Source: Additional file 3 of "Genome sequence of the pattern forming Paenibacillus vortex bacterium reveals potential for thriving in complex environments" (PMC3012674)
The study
The authors sequence the genome of P. vortex, a Gram-positive, spore-forming, flagellated soil bacterium that lives in large patterned colonies, and compare its gene content with that of 500 other bacterial genomes. Movies of living colonies accompany the genome work.

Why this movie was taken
It is part of the basic description of how the bacteria behave in a colony, here at an early stage of colony organization. No mutant, drug or other treatment is mentioned. It is a single view at 50x magnification, played at 60 times real speed (1 s of playback is about 1 min). No fluorescent marker or stain is mentioned for this movie; the colours do not report any molecule. The growth medium, agar concentration, colony age, exact imaging method, frame interval and total duration are not stated for this file. There is no scale bar or printed clock. The paper does not label individual structures in the frames.

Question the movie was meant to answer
How are the bacteria arranged at an early stage of colony organization, and how does that arrangement change over time?

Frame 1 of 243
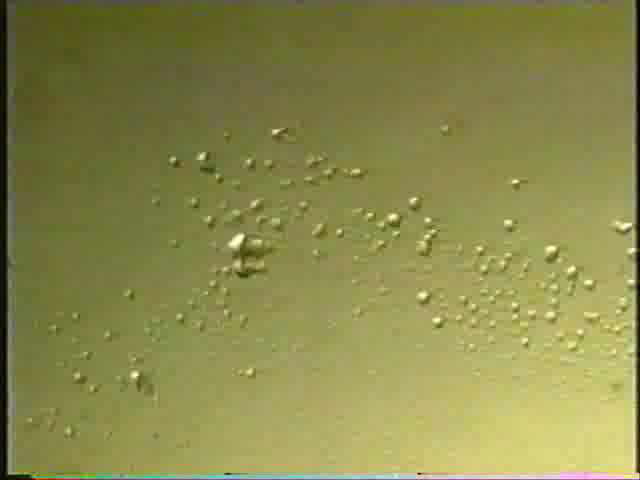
Paenibacillus vortex lives on agar as a collective: rod-shaped cells, each driven by flagella, grow, divide and swarm together in a thin layer of fluid. In mature colonies described in other work, they secrete lubricating fluid and pack into dense groups that rotate as vortices or glide as snake-like swarms, so that expansion depends on groups rather than lone cells. This movie asks how the cells are arranged before that large-scale pattern exists, and how the arrangement changes.

At this moment the population is split into many small, separate, rounded mounds, scattered in a loose, arching band with apparently uncolonized agar on its outer side. The contrast is surface relief, lit on one flank and shaded on the other, so the mounds stand above the agar. At 50x a single bacterium should be barely resolvable, so each mound is probably a microcolony or a packed cluster of cells, grown in place or gathered by swimming. Their unequal sizes fit different founding times, growth or merging, and a few paired or elongated ones could be neighbours in contact. The largest, irregular body may be a bigger aggregate or a flaw in the agar. No continuous swarm, branch or obvious vortex joins the clusters yet, and one frame cannot show whether cells are circulating within them.

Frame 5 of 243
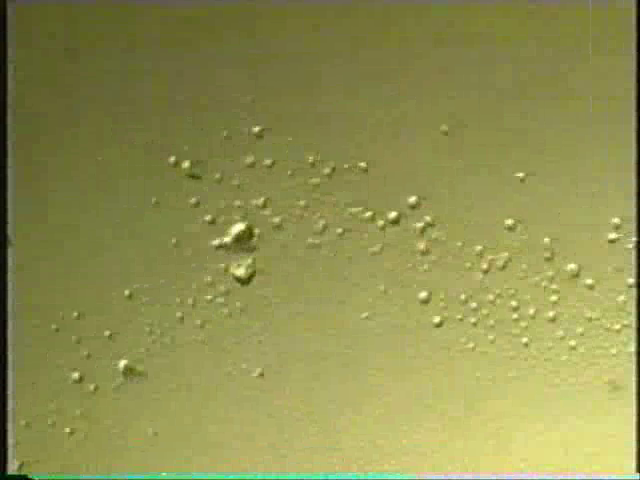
Some of the bacterial clusters are moving as units while most stay put, so the mounds are not all microcolonies fixed where they grew. At the outer edge of the band, one cluster glides along the front, a neighbour slides along the edge toward the flank and draws up to a resting mound, and another, far down the flank, shifts outward. Round mounds beside them hold position, which rules out stage drift and argues against one shared fluid flow driving the travellers. The likely motor is flagellar swimming by cells packed together and sharing a fluid film. Whether the still mounds are spinning in place cannot be seen from their smooth outlines.

The largest aggregate changes shape: its upper mass swells into a compact body with a trailing lobe, and a clear gap now separates it from the lower mass. That makes my earlier idea of an agar flaw unlikely. Internal rearrangement of motile cells is the better explanation, because at this playback speed the interval is probably too short for much growth. The first view was smeared, so a true split is uncertain.

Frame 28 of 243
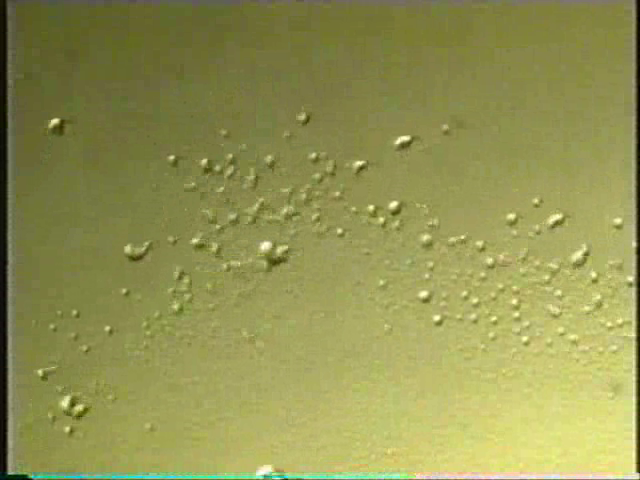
The bacteria are splitting and reassembling their aggregates, so at this stage a cluster is a temporary association of motile cells. The lower of the two large aggregates opens into a ring, loosens as the upper one comes into contact, then breaks into small clumps. The upper body stretches, rounds up and becomes lobed again. Some cells may have passed between them, but the contact is too blurred to show it.

Other clusters travel intact. One glides steadily down the band's outer flank as a crescent with a trailing tail, suggesting coordinated flagellar swimming that leaves cells or fluid behind. Farther down, another elongates beside two resting mounds, which then disappear as separate bodies; it probably swept them up. One cluster leaves the band for bare agar and another enters across it, so groups do cross uncolonized surface, presumably carrying their own fluid. Many round mounds on the opposite flank stay put, perhaps spinning in place or held by local wetting. Growth is too slow to explain this remodelling.

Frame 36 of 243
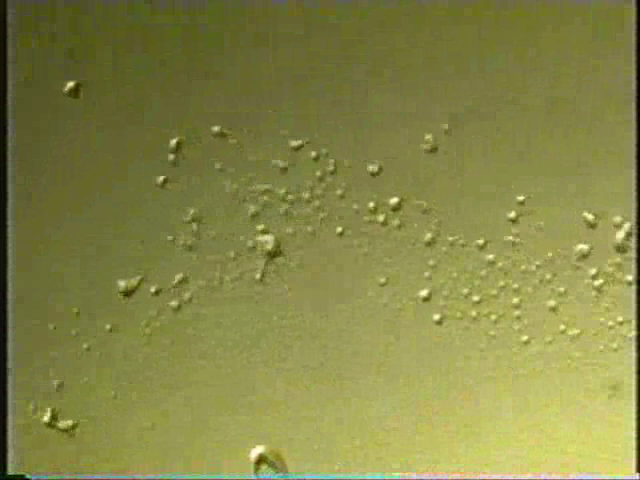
The bacteria are now remodelling the band's outer flank by steady group motility, and small clusters there are coalescing. Several small mounds glide outward while the patch behind them becomes sparser. One draws up against a resting mound, and another leads with a faint trail behind it. The crescent keeps gliding down the flank and reaches a small resting mound, which is no longer separate; it was probably absorbed, though it could be hidden underneath. The lone cluster continues over bare agar away from the band, so a group can keep moving without its neighbours, probably within its own fluid.

The central aggregate takes on small clumps at its margin and draws out a thin tail ending in a knob, perhaps cells being shed or a stream still joining it. A much larger body moves into view from the inner side with a hollow, arched outline. This could be a looping swarm or an early vortex, but circulation is not visible. Many mounds on the opposite flank still hold position, so mobility remains local to each group.

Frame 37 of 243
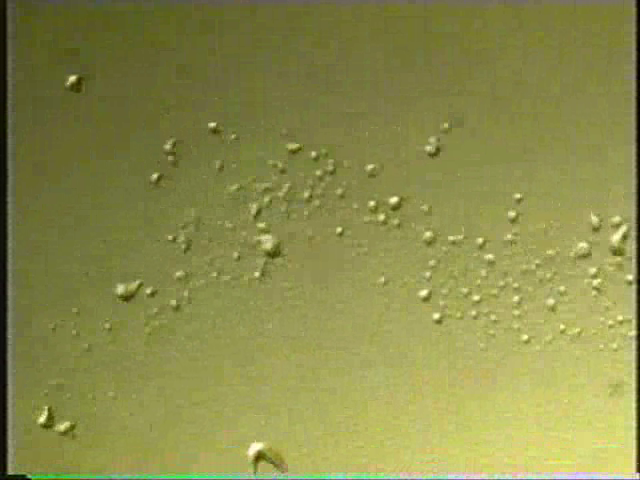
The motile groups keep advancing in short steps, each less than about one cluster width, and neighbours tend to go the same way. Three small clusters on the outer flank all shift outward, two still with faint trails behind them, and the lone cluster on bare agar moves farther from the band. Mounds on the opposite flank stay put, so the movement is local, probably driven by flagella within each group's own fluid.

The crescent creeps on with its head-and-tail shape intact, and a small mound behind it closes some of the gap. It may be following a wetted track, though a shared heading would look the same.

Other groups are looser. Inside the outer flank, a diffuse clump thins and breaks into smaller pieces, and two bodies farther down that were touching now show a gap. The large arched body spreads into two limbs, which fits a bending, looping swarm better than a closed vortex, but part of it lies out of view.

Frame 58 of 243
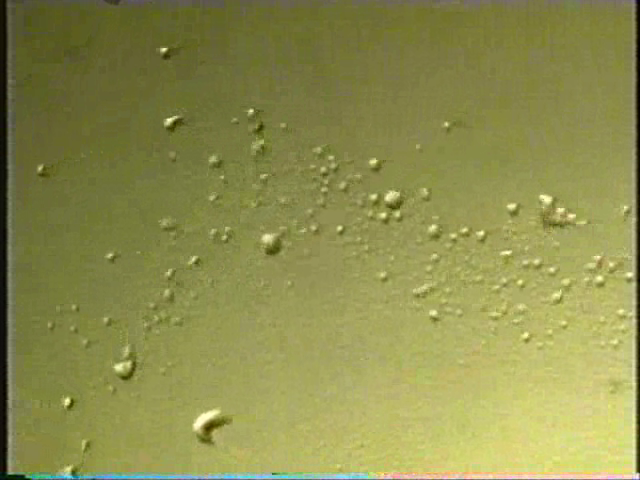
The bacteria keep two kinds of group going at once: fast travellers and stationary mounds that travellers can join. A two-lobed cluster from the outer edge glides inward, meets a resting mound and ends as one larger, round body, so this merger is clearly seen. Farther along that flank, large neighbours fuse, travel and become lobed as a small cluster reaches them, so this side is less quiet than I suggested.

The central aggregate loses its tail and rounds up, perhaps as its cells circulate, though no rotation is resolved. The crescent bends its course past small mounds that do not move, which argues against bulk flow carrying it; small clumps straggle behind. The large arched body, now fully visible, glides as a curved comma, fitting a mobile swarm better than a closed vortex.

Two more small clusters cross bare agar on different headings, while the earlier lone one leaves view. Each group apparently steers itself, probably by aligned flagellar swimming inside its own fluid.

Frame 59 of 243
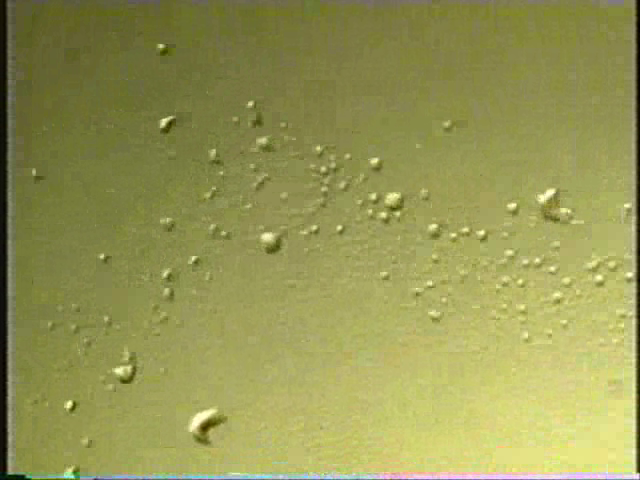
The bacteria keep moving as separate groups, and over this short interval the mobile ones differ mainly in how well they hold together. The large comma-shaped swarm and the crescent each creep forward with their curved outlines intact, so cells inside probably keep aligned headings while the group advances. On the outer flank, small clusters on bare agar shift by less than about their own width in different directions, again suggesting that each is driven by its own flagellated cells.

Other groups rearrange. The large fused body on the opposite flank bends into an open hook with two lobes, which suggests that its merged parts have not yet settled into one heading. A loose clump near the inner edge there separates into smaller pieces, while one near the band's crest becomes rounder. Most round mounds stay put.

The central aggregate carries a short, faint stub. It points toward the crest, on the opposite side from the tail the aggregate had earlier, so it is a new protrusion rather than a remnant, perhaps a few cells leaving or joining. Apparent loss of the finest specks is unreliable because compression blurs them.

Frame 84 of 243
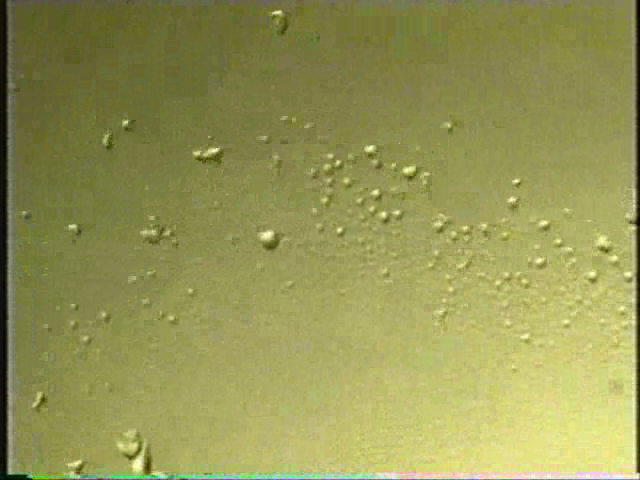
The bacteria are turning collisions and internal rearrangement into new group headings. The hooked body on the far flank draws together into a compact, tapered swarm and then glides out of view, as expected if its lobes had to agree on one heading before the group could travel. The large comma straightens into a rod as it closes on the crescent, and the two end side by side. They are in contact or nearly so, but no fusion is visible yet.

Mergers also reverse. The large round mound near the crest, probably the one formed by the earlier fusion, stretches and gives way to several small round mounds, so joining need not be permanent. A clump on the outer flank also loosens, while an elongated neighbour glides inward. Another group curls outward onto bare agar.

The central aggregate stays put and loses most of its stub, and small mounds beside the crescent's path remain in place after it has passed. Motility therefore still belongs to individual groups, probably set by cell alignment and local fluid.

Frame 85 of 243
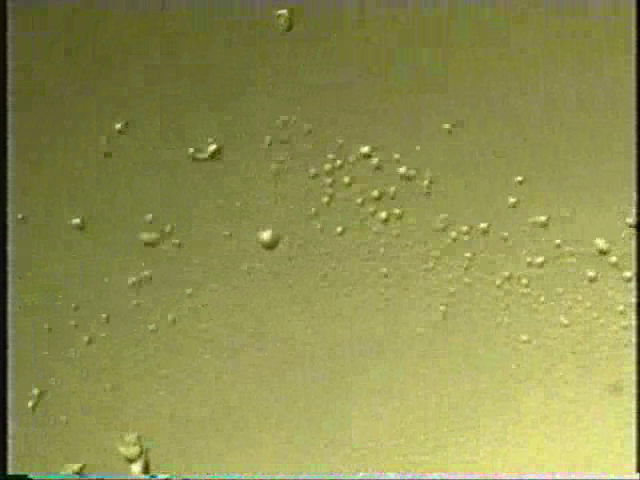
The bacteria continue to rearrange inside their groups faster than most groups travel. On the outer flank, an elongated cluster bends into a shallow hook with most of its mass at one end, as if its cells are turning to a new heading. Nearby, a ragged clump looks like a smooth, elongated body with small mounds beside it, but compression blurs this view, so it is not good evidence that its cells have packed together. The small mounds beside it are more clearly separate than before, which fits pieces coming loose from the clump.

On the opposite flank, a round mound becomes elongated while barely moving, and another now has a small mound against its side. This could be a new arrival or a piece being shed.

The large comma and crescent remain distinct where they touch. The former comma slips farther out of view while its partner shifts little, so they may be sliding past each other. The central aggregate and most round mounds hold position. Fainter clumps seem to vanish, but compression makes their dispersal uncertain.

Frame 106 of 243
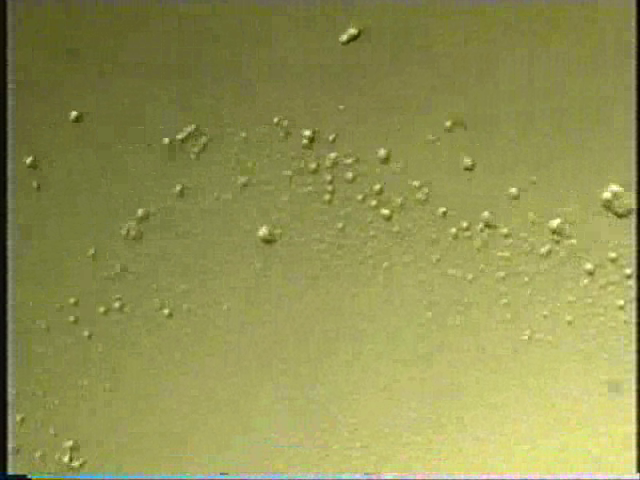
The bacteria show that meeting does not guarantee merging: how groups approach, and probably whether their fluid films join, seems to matter. On the outer flank, two small clusters cross paths over bare agar, pass close together and keep their own headings. On the opposite flank, an elongated cluster passes alongside two others without lasting fusion, then runs into a stationary mound in the band and ends as one larger body with it. A larger traveller there moves steadily toward the crest, picking up small mounds at its margin.

Stationary mounds are not permanently fixed either, since one at the crest leaves the band and glides onto bare agar. Internal order is equally temporary: the shallow hook opens into a broken loop, and the ragged clump near it draws into a compact lobed mass and then loosens again. A large curled swarm enters on the far flank and tightens while advancing, possibly with cells circulating, though rotation is unresolved.

The central aggregate stays put. The touching comma and crescent leave view, so their fusion remains unsettled.

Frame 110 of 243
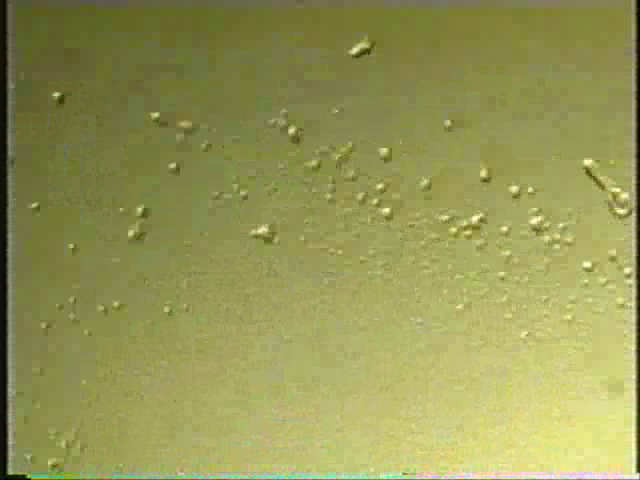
The bacteria in the large curled swarm are turning a loop into a directed stream. Their body on the far flank opens steadily and sends a narrow, straight column with a rounded tip onto bare agar, while a ring stays at its base. Cells are probably leaving the curl in alignment, with flagellar thrust and the fluid film keeping them in file. This makes a lasting vortex, which I had considered possible, less likely, though cells circulating in the ring cannot be ruled out.

On the outer flank the broken loop does the opposite: it falls apart to a small remnant while a compact mound beside it moves outward. The large traveller heading toward the crest now leaves several small mounds around and behind it, so it sheds cells as well as gathering them. Ahead of it, a smaller group draws up against resting mounds without clearly fusing. A loose ring of clumps nearby seems to condense into one mound, but compression hides the step.

The central aggregate becomes lobed again without travelling.

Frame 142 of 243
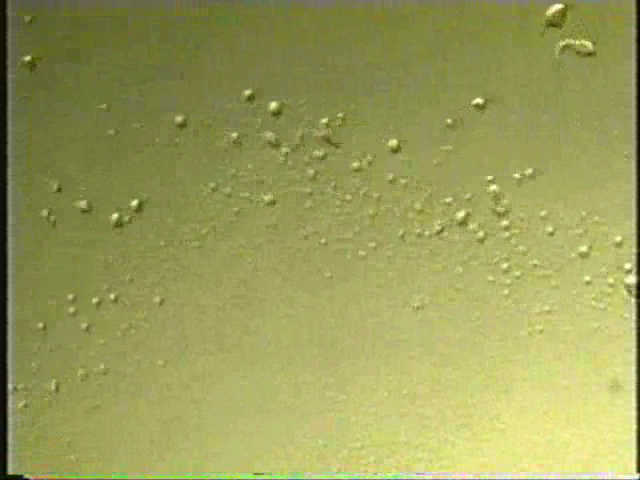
The bacteria are breaking up large groups as readily as they build them, so group size at this stage reflects a balance of joining and shedding. On the far flank, the column lengthens onto bare agar and then gathers into a compact head with a faint curved trail, probably fluid and stray cells. Farther out it apparently divides into a rounded body and a separate arc. An elongated swarm returning from bare agar stays intact until it reaches the crest, then breaks into small clumps, perhaps because its fluid spreads into ground already wetted there.

Nearby, two mounds merge into one large body that persists for a while before giving way to a chain of small mounds. Another cluster leaves the band, touches a resting mound and glides past it, again without lasting fusion.

The central aggregate drifts outward while shrinking to a small mound, shedding pieces on the way, so I was wrong to treat it as anchored. Small mounds on the outer flank are not quite anchored either: they keep their grouping but creep outward by up to about one mound width. Mounds on both flanks creep outward, and sideways drift differs between the flanks, so this is probably slow spreading of the wet population, by growth, fluid or sluggish swimming, rather than camera drift.

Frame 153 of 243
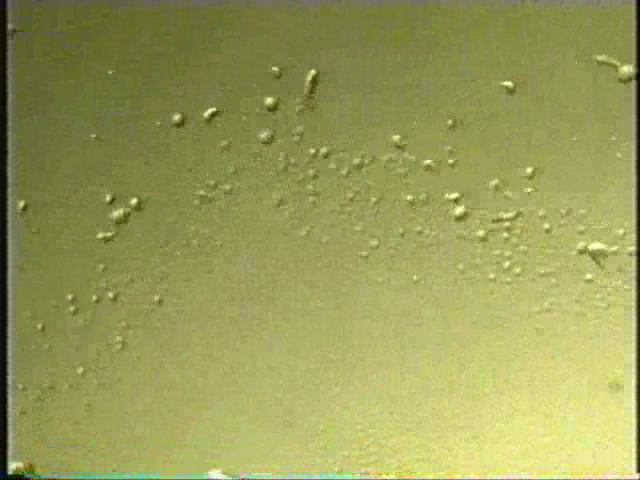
The bacteria are gathering loose cells into directed groups again, while rings prove short-lived. At the crest, a faint, irregular clump draws into a narrow column and leaves the band with a smudged trail, probably as its cells align and carry fluid with them. On bare agar, the separate arc keeps travelling but rounds up at its front, becoming a swollen head with a thin tail, as if leading cells slow and those behind pile in.

On the far flank, a chain of mounds opens into a ring that lasts briefly, then leaves a short bar and a small mound. That chain was therefore still rearranging, not simply the end of a break-up. The ring resembles a vortex, but no circulation is resolved and it does not persist. Nearby, a large fan-shaped body glides inward to a small mound.

On the outer flank, a traveller fuses with a resting mound, and the product stretches and sheds an elongated piece. Four small mounds farther down hold position throughout.

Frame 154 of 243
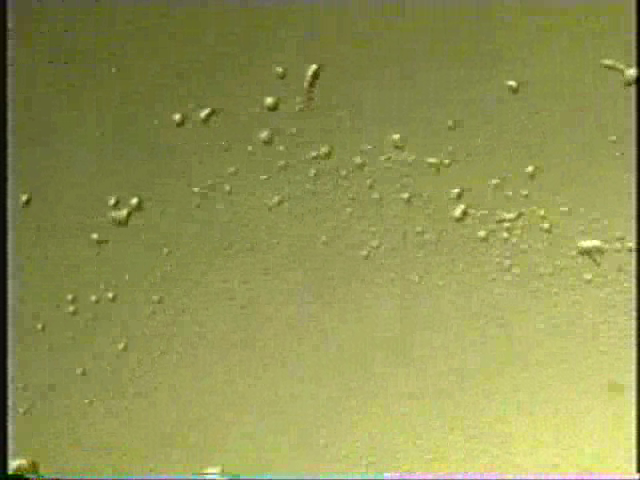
The bacteria keep their travelling groups intact over this short step, and the clearest change is a join. On the far flank, the fan-shaped body moves inward onto the small mound ahead of it, and the two now form one blunt bar with the trailing wedge still behind. Their fluid films have probably met, letting the cells mix, but earlier mergers have reversed, so this one may too.

The column at the crest edges farther onto bare agar with its trail still attached, and the swollen head and tail advance together, so the cells in each probably share a heading. On the outer flank, the recently shed piece draws away from the body that released it, while a small mound beside that body moves closer. Shedding and gathering can therefore occur around one group at once.

The four small mounds farther down stay put. Many of the faintest mounds seem to vanish, but compression blurs them, so this is not evidence of dispersal.

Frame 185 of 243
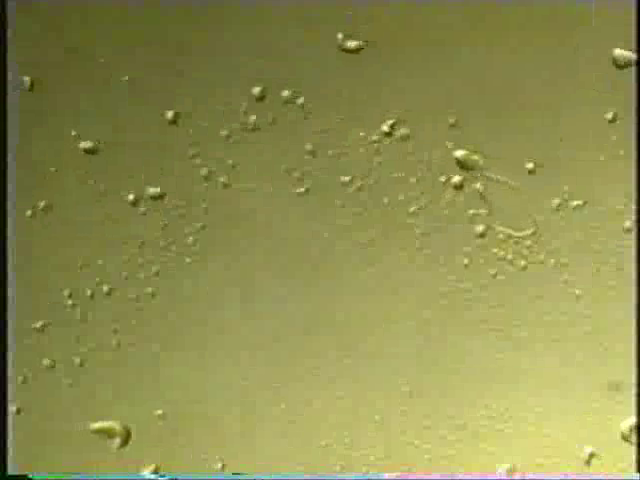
The bacteria are redirecting whole groups, and contact with a neighbour can leave cells behind as well as add them. The fan-shaped body on the far flank travels into the band and touches a short bar of cells. It then turns toward the crest, leaving that bar as a longer, thin curved line, probably shed cells and fluid. As it reaches a small arched clump, the clump stops being separate and was probably absorbed. The body packs into a large oval head with a trailing tail, as expected if its cells share a heading.

The column from the crest leaves its trail behind, rounds up on bare agar and then turns back toward the band as a crescent. Groups can therefore reverse course without an obvious collision, probably as their cells realign.

Two large curved swarms enter from the inner side; one advances steadily with its hook intact, while the other curves back out of view. The four small outer-flank mounds keep their grouping but again creep outward by somewhat less than a mound width, far slower than the travelling groups. More specks appear there, but a sharper image may explain this.

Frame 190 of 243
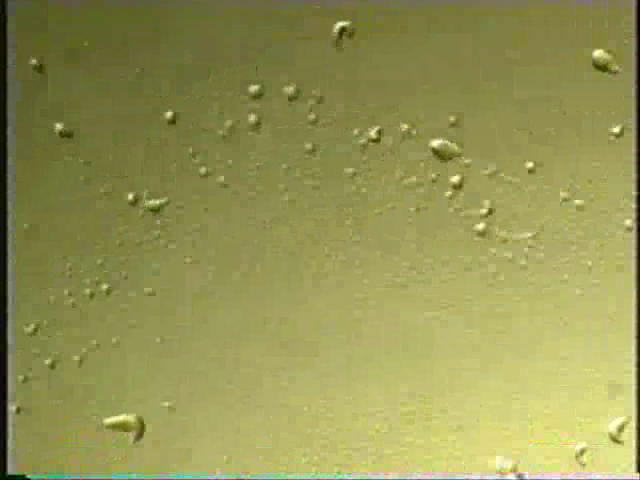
The bacteria in the large oval group are moving forward while paying out their tail onto the agar. The head advances steadily toward the crest, but the tail's far end stays put, so the tail lengthens, becomes beaded and then appears broken. This suggests a deposited trail of cells and fluid that is no longer driven along with the head. Nearby, a curved strand beside a resting mound draws into a new compact mound, so stray cells can regather, probably pulled together by swimming and shared fluid.

The crescent beyond the crest does not continue toward the band. Its mass swings through a small knob into an arch that shifts outward, so my reading of it as heading back was premature; its cells are still changing direction.

The hooked swarm keeps its shape as it advances, and a teardrop-shaped group enters on the far flank, head first. Two outer-flank clusters travel while small mounds there hold position. The finest specks fade abruptly, probably through compression.

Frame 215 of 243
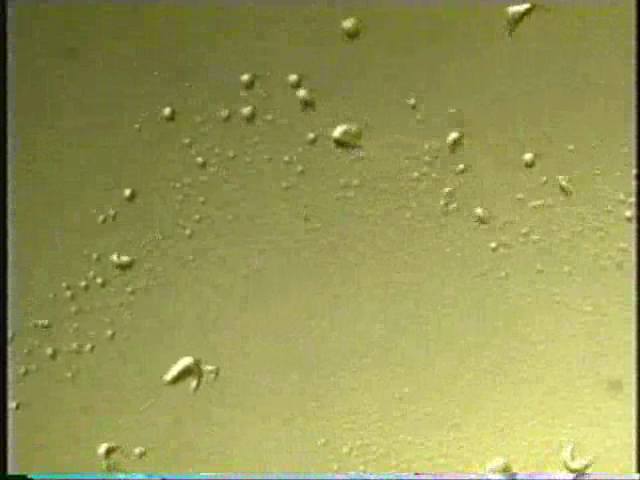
The bacteria in the arched group beyond the crest have stopped travelling and packed into a round mound. The arch keeps turning in the same sense as before, its free end curls inward, the loop closes into a ring, and the centre soon fills; the disc barely shifts afterward. Cells turning into a closed loop would cancel their net thrust, so this is the best candidate yet for a vortex, though rotation of the finished disc is not resolved.

The large oval group keeps a steady pace along the crest and loses its tail, so its advance does not depend on it. It skirts a small clump, which breaks up beside it. Ahead, a loose cluster compacts, travels and comes to rest against a crest mound, still distinct.

On the far flank, one mound swims into another; the joined body then moves outward, leaving small mounds behind, so joining can set resting cells moving.

The hooked swarm advances with a faint trail, and a small clump travels just ahead of it until they nearly touch. The clump could be pushed by the swarm's fluid or swimming on the same heading. The teardrop group bends outward and starts leaving view.

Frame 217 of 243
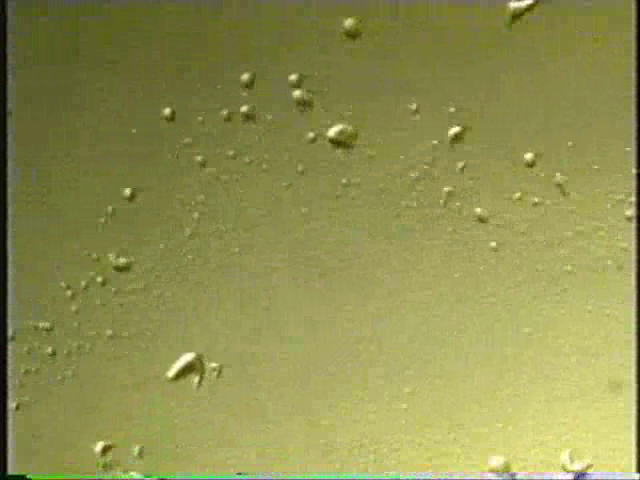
The motile groups keep their headings and internal shape through this short step, and the round mound beyond the crest does not move. After closing from an arch, that disc has lost its net drive, as expected if its cells now circulate or have no shared heading; rotation is still unresolved.

The large oval group glides on along the crest without its tail and narrows its gap to a small resting mound in its path, though they have not met. The joined body on the far flank shifts farther outward, so it is still being driven as one unit after its merger. The hooked swarm advances with its curve intact, and the clump beside it moves by nearly the same small amount. That fits either a shared heading or a push from the swarm's fluid, and this step cannot separate them.

One of the paired crest mounds broadens slightly beside its still distinct neighbour. Faint specks and the swarm's trail fade abruptly, but compression makes their loss unreliable.

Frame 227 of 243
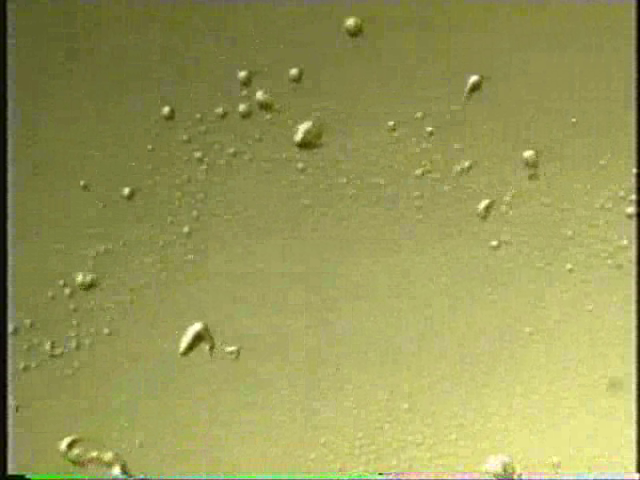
The bacteria in the large oval group are again adding resting cells to a moving body. The group runs straight into the small mound in its path along the crest, the mound stops being separate, and the body rounds up, probably as the two fluid films join and cells mix.

Contact is undone close by. One of the paired crest mounds leaves its neighbour and glides toward other resting mounds, so their touching never became fusion. On the far flank the joined body streams outward as a head with a thin tail, and a small traveller draws up against a stationary mound.

The hooked swarm draws ahead of its clump, which now travels beside and slightly behind it, sometimes apparently linked by a thin strand. A clump that is no longer in front is hard to explain by pushing, so a loose link or a shared heading is more likely. A long curved swarm enters from the inner side behind its head. On the outer flank, a cluster loosens, travels and compacts again. The disc beyond the crest stays put, still round, without visible rotation.

